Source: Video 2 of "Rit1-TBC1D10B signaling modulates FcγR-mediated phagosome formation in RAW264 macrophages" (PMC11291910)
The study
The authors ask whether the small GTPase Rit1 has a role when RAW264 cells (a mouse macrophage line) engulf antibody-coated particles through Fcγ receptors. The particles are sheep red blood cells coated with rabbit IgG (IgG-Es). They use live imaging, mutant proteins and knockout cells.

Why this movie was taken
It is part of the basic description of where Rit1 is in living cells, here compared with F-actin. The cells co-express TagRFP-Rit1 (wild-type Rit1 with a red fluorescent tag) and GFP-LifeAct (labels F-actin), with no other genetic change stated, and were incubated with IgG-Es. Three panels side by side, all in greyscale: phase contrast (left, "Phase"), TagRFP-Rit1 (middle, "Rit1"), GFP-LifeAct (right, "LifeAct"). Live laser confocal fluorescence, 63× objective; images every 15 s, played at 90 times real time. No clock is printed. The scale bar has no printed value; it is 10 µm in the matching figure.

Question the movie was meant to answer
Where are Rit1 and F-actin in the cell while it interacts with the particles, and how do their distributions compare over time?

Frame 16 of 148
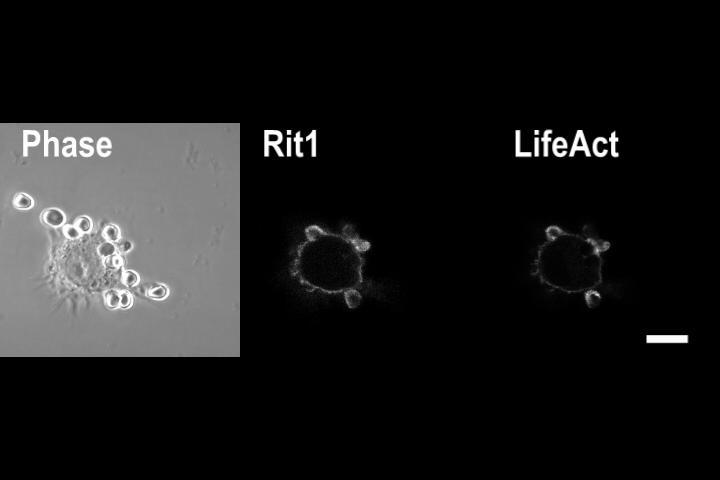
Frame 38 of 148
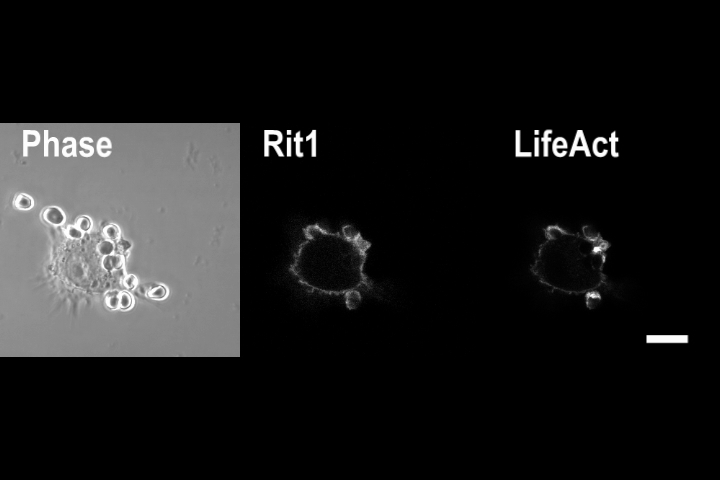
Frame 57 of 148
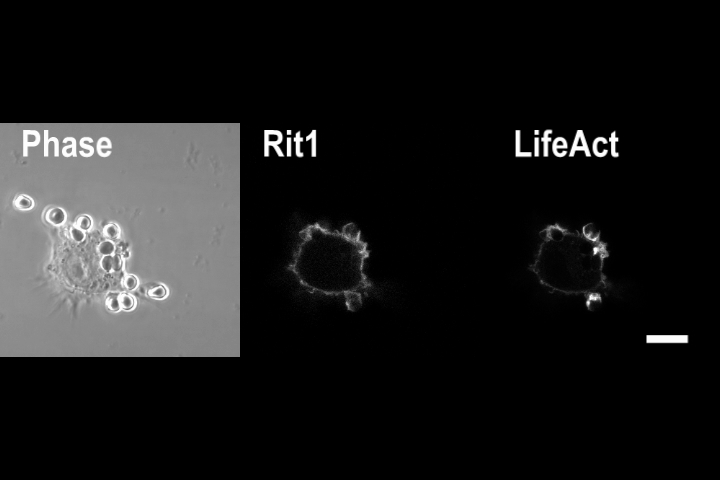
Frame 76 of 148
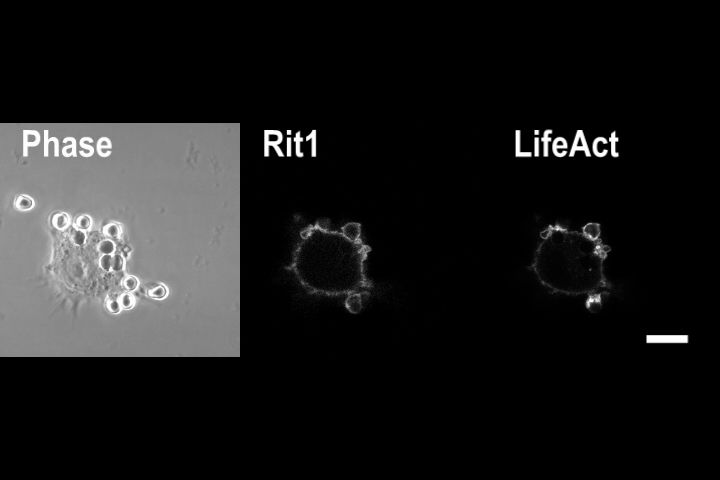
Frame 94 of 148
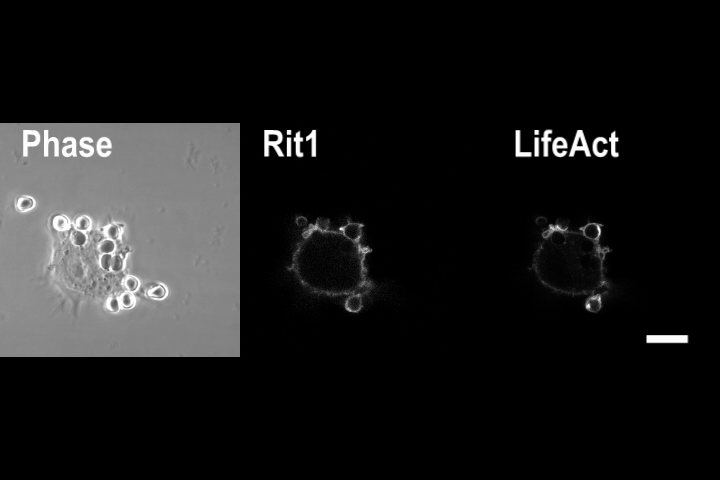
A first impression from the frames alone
F-actin moves from the base of a non-completing cup to its outer end, and the particle's motion reverses with it. The frames show actin as a thickening slab between the cell body and the particle (about frames 25-76) while the particle moves outward by nearly 2 µm. Actin then spreads around the rim (about 88-108) and gathers at the far end (117-146) while the particle returns. In established models a cup usually clears actin from its base and then closes and internalises. Here the whole actin pool seems to relocate and the red cell stays outside. Inference: dense actin, with or without myosin, pushes or squeezes the particle away from wherever it gathers, so a cup could exert force in either direction. A neighbouring red cell or a tether out of plane could also move it.

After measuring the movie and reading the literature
Actin switches sides as red cell reverses
In one of five macrophage cups followed, actin built up beneath an antibody-coated red blood cell as it moved about 2 µm outward, then gathered on the outer side as the cup closed around it in the image plane and the red cell moved back about as far.

A macrophage cup around an IgG-coated red cell normally grows actin at its base, extends a ring along the target, closes, and draws it in. The first reader saw a red cell that seemed to break this rule: actin switched sides, the red cell reversed, and it was not taken in.

What cannot be tested comes first: these files have no 3D data, sealing label, force measurement or inhibitor, and the other two movies lack actin. Cause is therefore inference. The full pattern is in 1 of 5 cups in one cell.

In that cup the motion is real. Over 4 min the red cell moves about 1.9 µm outward, then about 1.9 µm back, with drift of at most 0.2 px. A second tracking method agrees, and most of the motion remains after subtracting the neighbouring red cell. LifeAct on the cell side triples, then falls more than fourfold; LifeAct on the outer side rises from almost nothing to saturation.

Three parts of the reading need changing. Actin is not simply relocated: its total triples. The cup probably completes: LifeAct surrounds 58% of the red cell before the turn and 100% at t21, and the outer boundary stays put while actin fills the space behind the returning red cell. And outer actin does not start the reversal: 92-100% of the actin is still basal at the turn. Later it could push, or fill vacated space.

Other cups limit the claim. The upper-right cup, boxed in Fig 3, shows the same actin order but only 0.3-0.6 µm of outward movement, and there actin slightly leads motion, whereas in the lower cup motion leads by 45-60 s. Late cup A moves outward about 0.7 µm without matching base actin, late cup B moves outward before base actin appears, and the upper-left cup only moves in. Basal actin driving outward movement is therefore not general even here.

Fig 3 shows the lower cup without discussing it; the text says only that Rit1 and F-actin leave the phagosome after closure. The nearest paper opened, PMC13142426, describes the second half in RAW264.7 cells: a ring becomes a cap after enclosure, thought likely to push the phagosome inward. Outward-then-inward motion is known for zymosan in neutrophils, where antibody targets move only 0.12 µm. What is left is the size of the outward stroke in one antibody-receptor cup. I judge it a new case of a known kind. Test: track many isolated red cells in 3D with an outside-only label, inhibiting Arp2/3 at the turning point.

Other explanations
1) First reader's version: a non-completing cup whose whole actin pool relocates and pushes from wherever it sits. About 10%. For: side switch and reversal are real. Against: in-plane ring closes; total LifeAct triples; 92-100% of actin is basal when the red cell turns; late cups A and B move outward without matching base actin.
2) Squeezing, rim contraction or recoil moves the target and actin fills vacated space (compare popping and myosin-II closure, PMC8585483). About 20%. For: motion leads actin by 45-60 s. Against: lasts minutes, no dumbbell shape; lead has the opposite sign in the upper-right cup.
3) Neighbouring red cell or tether. About 7% as main cause. For: the adjacent red cell turns about 1 min earlier. Against: 6.5 px out and 6.0 px back remain after subtracting it. An unseen tether is not excluded.
4) Artefact. Under 3% for drift, splice or bleaching: drift 0.2 px or less, motion in three channels, LifeAct at the opposite cell edge stable at 12-15. Tilt or out-of-plane motion is untested.

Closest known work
Nearest: PMC13142426 (opened; 2026 preprint), RAW264.7 with IgG beads: basal podosomes, then ring, then after enclosure an actin cap over the top 'likely associated with pushing the newly internalized phagosome toward the cell interior'. Same: actin order and inward movement. Differs: beads; no outward excursion in the passages read. It mentions an earlier actin burst after complement-receptor phagosome closure; a search did not find that paper.
PMC3029235 (opened): neutrophils push zymosan out 1.03±0.3 µm before taking it in, antibody targets only 0.12±0.14 µm. Same: out then in. Differs: here about 1.9 µm for one IgG red cell, other cell type.
PMC8585483 (opened): actin teeth, myosin-II closure, sudden popping of soft IgG beads in or out. Differs: gradual motion here.
PMC7948798 (opened): 3D imaging of IgG red cells squeezed in cups; no match in the passages read.
PMC6425032 (abstract only).
Left as new: only the size of the outward stroke for an antibody-coated target, 1 of 5 cups, followed by the cap-phase return.

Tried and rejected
Drift (0.2 px or less). Splices: only repeats of 32 images. Bleaching or gain change. One conserved actin pool: rejected, total triples. Outer actin as trigger of the reversal: rejected at margins 0-3 px. Neighbour drag as main cause: 6.5 px out and 6.0 px back remain after subtraction. 'Non-completing': not supported, LifeAct closes in plane, though sealing is unproven. A general rule that base actin goes with outward motion: fails in late cups A and B. A fixed order of motion and actin: sign differs between the two cups; each lag comes from one smooth event.

